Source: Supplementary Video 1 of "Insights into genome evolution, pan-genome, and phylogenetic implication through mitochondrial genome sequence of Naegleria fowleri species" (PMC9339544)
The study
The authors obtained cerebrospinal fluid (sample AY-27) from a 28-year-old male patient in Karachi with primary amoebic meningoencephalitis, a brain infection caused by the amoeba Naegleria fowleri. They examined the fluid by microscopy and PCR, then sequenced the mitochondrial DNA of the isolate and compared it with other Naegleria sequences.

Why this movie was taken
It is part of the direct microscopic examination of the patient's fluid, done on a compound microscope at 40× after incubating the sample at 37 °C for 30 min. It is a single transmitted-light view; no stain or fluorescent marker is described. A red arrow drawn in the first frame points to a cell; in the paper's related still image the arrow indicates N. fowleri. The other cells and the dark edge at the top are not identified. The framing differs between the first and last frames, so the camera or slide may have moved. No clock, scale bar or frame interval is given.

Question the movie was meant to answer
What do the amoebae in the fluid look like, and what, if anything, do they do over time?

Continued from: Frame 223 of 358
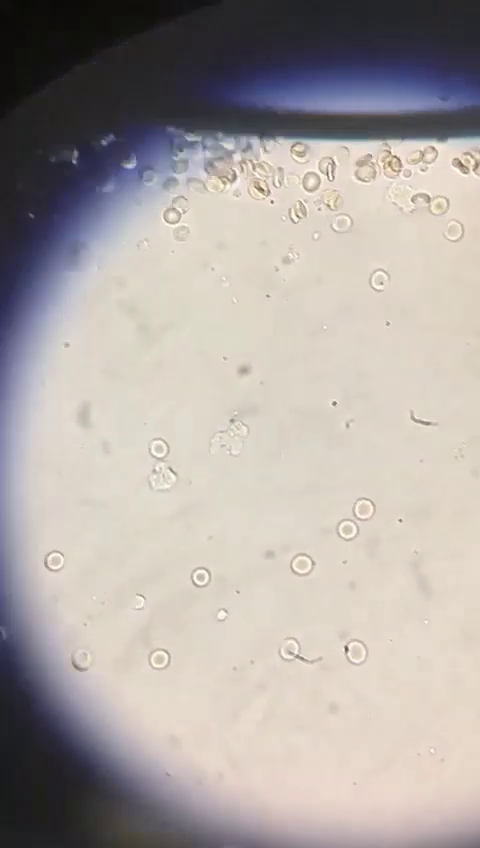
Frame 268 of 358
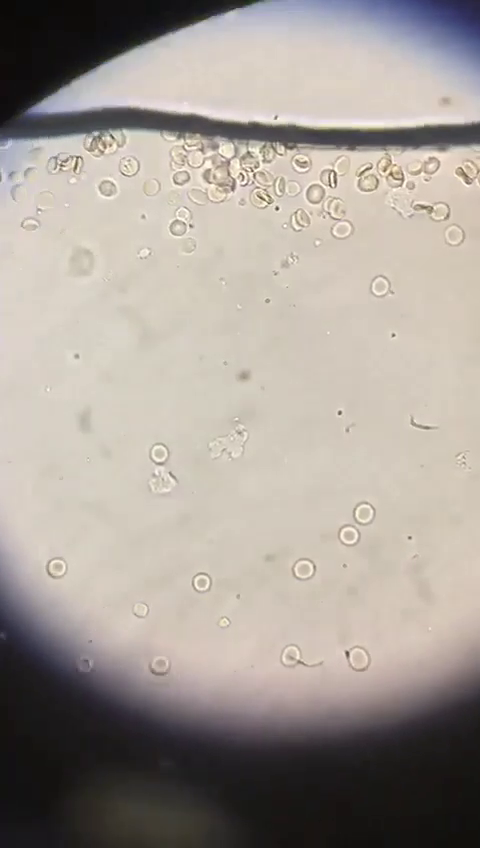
The suspected amoeba keeps remodelling while flow carries loose cells and particles past it. Its lobes splay further, with the side lobe reaching slightly farther toward its neighbour and the upper lobe narrowing, and its body barely moves. The dark particle that had reached the upper lobe now lies over it, still moving at the speed of free particles, so flow explains the overlap better than uptake.

The red cell beside the granular neighbour has drifted against it, and the neighbour's near side has drawn out into a short neck that touches the cell. Other isolated red cells have been drifting the same way, so the approach was probably passive. The neck could be active probing by an amoeba or leukocyte, or deformation on contact; no engulfment is visible.

The dark band advances roughly a quarter of a red-cell width and the cells packed along it follow. With light on both sides, the strip beyond it shows no cells, supporting a fluid–air boundary, probably drying; a bubble or coverslip edge remains possible. Beside the second ragged cell, the red cell that slid off it now lies edge-on, probably tipped by flow. The large pale body holds its place, so it may adhere to a surface outside the focal plane. The small squarish body's rim reappears, so it had not broken.

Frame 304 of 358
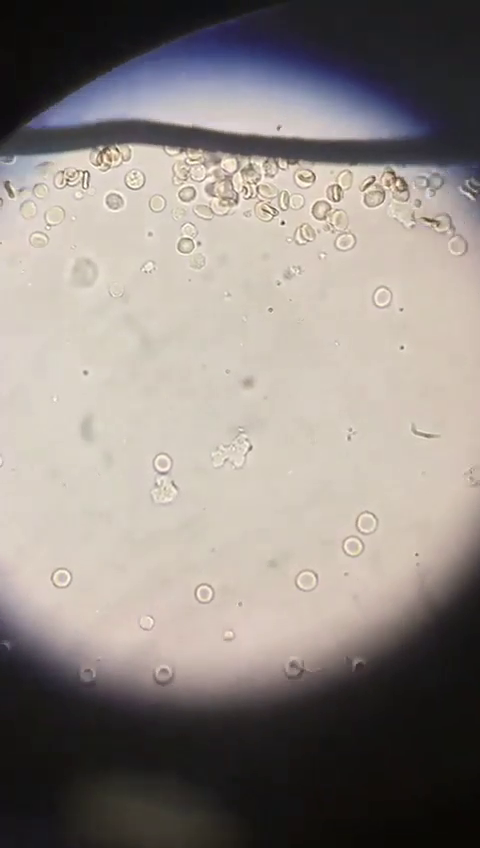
The drop's edge probably keeps pushing inward, and loose cells move with the fluid while the suspected amoeba stays attached. The dark particle fades from view as it crosses the arrowed cell and then reappears on the far edge, exactly where steady drift would take it. It therefore passed over or under the cell and was not taken up or expelled. The cell keeps its splayed lobes, and its upper lobe continues to narrow. At an ordinary video rate this is just over a second, so the lack of travel shows attachment better than inactivity.

The dark band, many red cells beside it and several suspended particles shift about a quarter to half a red-cell width, with a sideways component, so the flow is not simply straight away from the edge. The granular neighbour remains in contact with the red cell that drifted against it, without engulfing it.

As the shadow reaches the isolated red cells, their visible rims change but the cells neither lyse nor leave. The bent thread holds its curve while its red cell has slid along it, so the thread now overlaps the cell toward its centre; this suits a fibre fixed to the glass better than a flagellum. The star-shaped body now looks squarish and the squarish one rounder, so their earlier angular outlines were weak evidence of crenation or fragmentation.

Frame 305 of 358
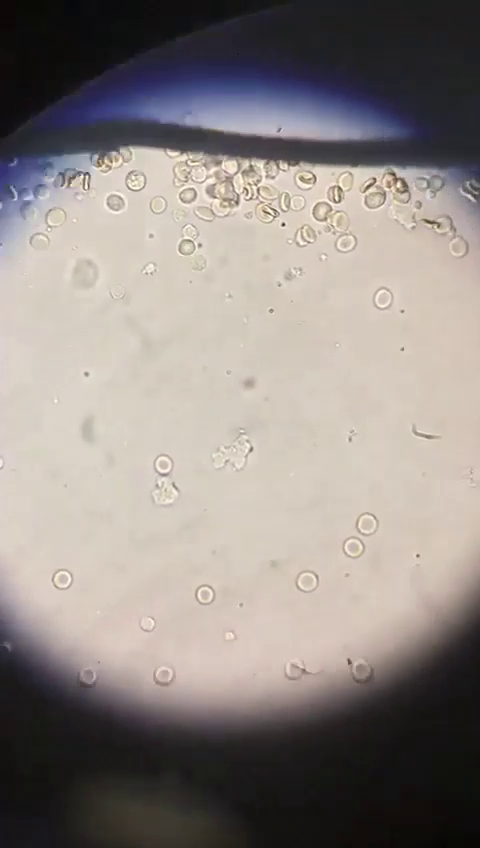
The living system does not visibly change in this single-frame step, about a thirtieth of a second at an ordinary video rate. The suspected amoeba keeps its blunt lobes and its place beside the granular neighbour, while the whole field shifts very slightly together. That is too brief for actin to advance a lobe or for the inward flow to be tested again.

As the shadow draws back from the settled red cells farthest from the band, what looked like a ragged fragment proves to be an intact ring-shaped red cell with a small dark particle beside it. The cell had not broken or been partly eaten; only part of its rim had been lit. The bent thread now shows as a continuous line running from within its red cell's outline to well outside it, which supports a fibre lying across the cell, though a filamentous bacterium remains possible.

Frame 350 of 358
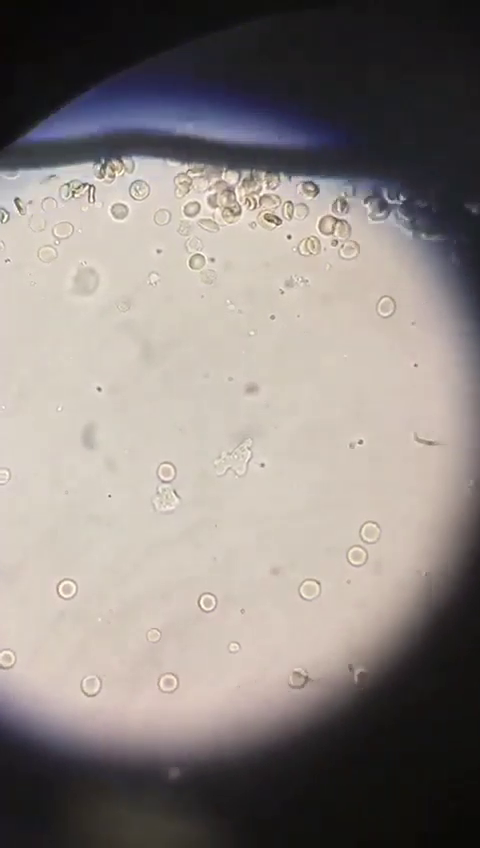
The suspected amoeba reshapes again while staying attached: its upper lobe, farthest from the granular neighbour, draws out into a thin tapered point, and the lobes on the neighbour's side remain broad. A narrow tail opposite a broad front would suit a polarised crawling cell, either a trophozoite or a leukocyte, but the body does not clearly travel. Nearby red-cell rims keep the same sharpness, so the taper is probably real, although a small bright speck near the lobe's tip may exaggerate its length. At an ordinary video rate this is 1.5 seconds. Such coordinated change makes a dead cell unlikely; it does not tell an amoeba from a leukocyte.

The dark particle that crossed the cell now leaves its far edge and drifts clear at the same speed as other particles, which supports passive transport; expulsion by a vacuole is not shown.

Several suspended particles move about half a red-cell width, many as much sideways along the dark band as away from it, and loose red cells follow by smaller, unequal amounts. An edge pushing straight inward therefore probably does not explain all the flow; evaporation along a curved edge or a slight tilt could add to it.

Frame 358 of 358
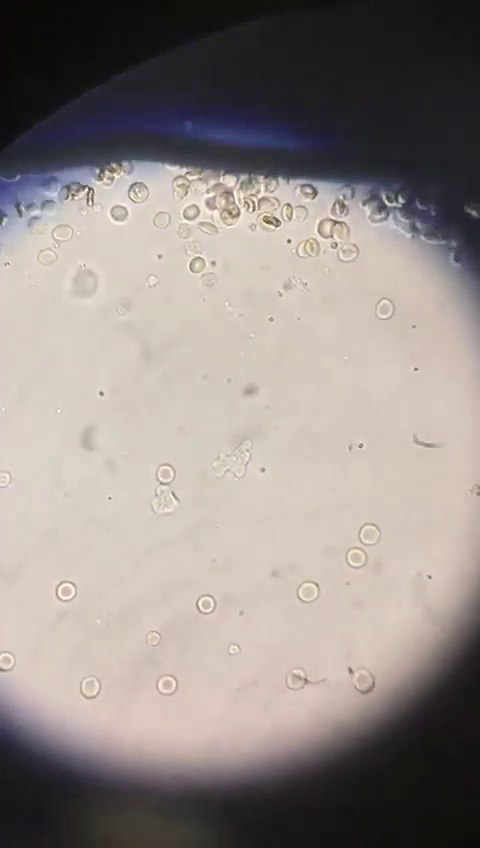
The suspected amoeba ends the movie attached but visibly reshaped, while fluid still flows past it. Over these last frames its splayed lobes and tapered upper point hold. Compared with its compact start, it has sent a lobe toward its neighbour and against the sideways flow, and narrowed on the opposite side. Particles, including the speck that had just cleared the arrowed cell, drift about a fifth of a red-cell width past the isolated red cells, away from the band and sideways. As the shadow withdraws, the red cell with the dark particle beside it appears whole again, so it was not lysing.

At an ordinary video rate the whole movie lasts about 12 seconds. Naegleria can exceed 100 µm per minute (PMC12139777), which would carry it two to three red-cell widths, but N. gruberi averaged only 14.5 µm per minute on an open surface (PMC13598255), less than half a width. The cell was therefore not crawling at full speed, but slower crawling is not excluded, and its continuing shape change argues that it is alive. Its granular, lobed form fits a trophozoite; a motile leukocyte could do the same. PCR and sequencing identify Naegleria fowleri in the sample, not this individual cell.

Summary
The drop holds probable red blood cells and several pale granular cells, at least one suspected to be an amoeba, in slowly flowing fluid. The arrowed cell begins compact and two-lobed, with a faint side bulge (frame 1). The bulge is clear by frame 43, about 1.4 s at an assumed 30 frames per second, and by frame 122 (4 s) it is a blunt lobe toward the granular neighbour. By frame 168 (5.6 s) the lobe holds specks and arches away from the body; by frame 350 (12 s) the opposite, upper lobe has thinned to a point. The body stays attached and travels no more than a fraction of a red-cell width.

Around it, the dark band moves inward by two to three red-cell widths between frames 1 and 350. Suspended particles drift away from it and sideways, by more than four widths in the longest case. The isolated red cells creep the same way by roughly half to one width, while the arrowed cell, its neighbour and the bent threads nearly hold their places. One red cell drifts into contact with the neighbour, and another slides off the second ragged cell and tips edge-on. A dark particle crosses the arrowed cell with the flow. Shadows repeatedly hide cells, but I saw no lysis or engulfment.

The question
The suspected amoeba looks like a thin, pale, granular cell with blunt lobes, clearest in frames 168, 222 and 358. It does something: it changes shape progressively, extending a lobe by about half a red-cell width and narrowing elsewhere, while red cells, threads and even its neighbour change much less. This is active amoeboid motion in place, and it argues for a living cell. Net crawling, division, swimming, a contractile-vacuole cycle and engulfment were not shown. A motile leukocyte could look similar. PCR supports *Naegleria fowleri* in the sample, not the identity of this cell.

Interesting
1. The arrowed cell's lobe toward its neighbour advances by about half a red-cell width (frames 1–190), against the sideways part of the flow, and later the upper lobe tapers (frames 304–350). This could be a lobopodium or bleb with withdrawal of the rear. I am fairly confident that it reshapes, because red-cell rims stay similarly sharp after about frame 100; the earliest part is less certain because focus changed. Fixed-focus timed imaging at 37 °C, with and without an actin inhibitor, would test it.

2. The granular neighbour meets a drifting red cell, and its near side becomes a short neck touching it (frames 168–268), then stays in contact to the end. This could be probing or an early attempt at ingestion, or passive contact. Confidence is high for the contact and low for its meaning. Longer imaging and an amoeba-specific antibody would test it.

3. The granular cells and threads hold their places as red cells slide past (frames 1, 168, 358); one red cell slides along a thread. This could mean adhesion to the glass, as in amoebae or leukocytes. I am confident of the relative movement, less of adhesion, since cells at different depths would also drift differently. Controlled flow and adhesion imaging would test it.

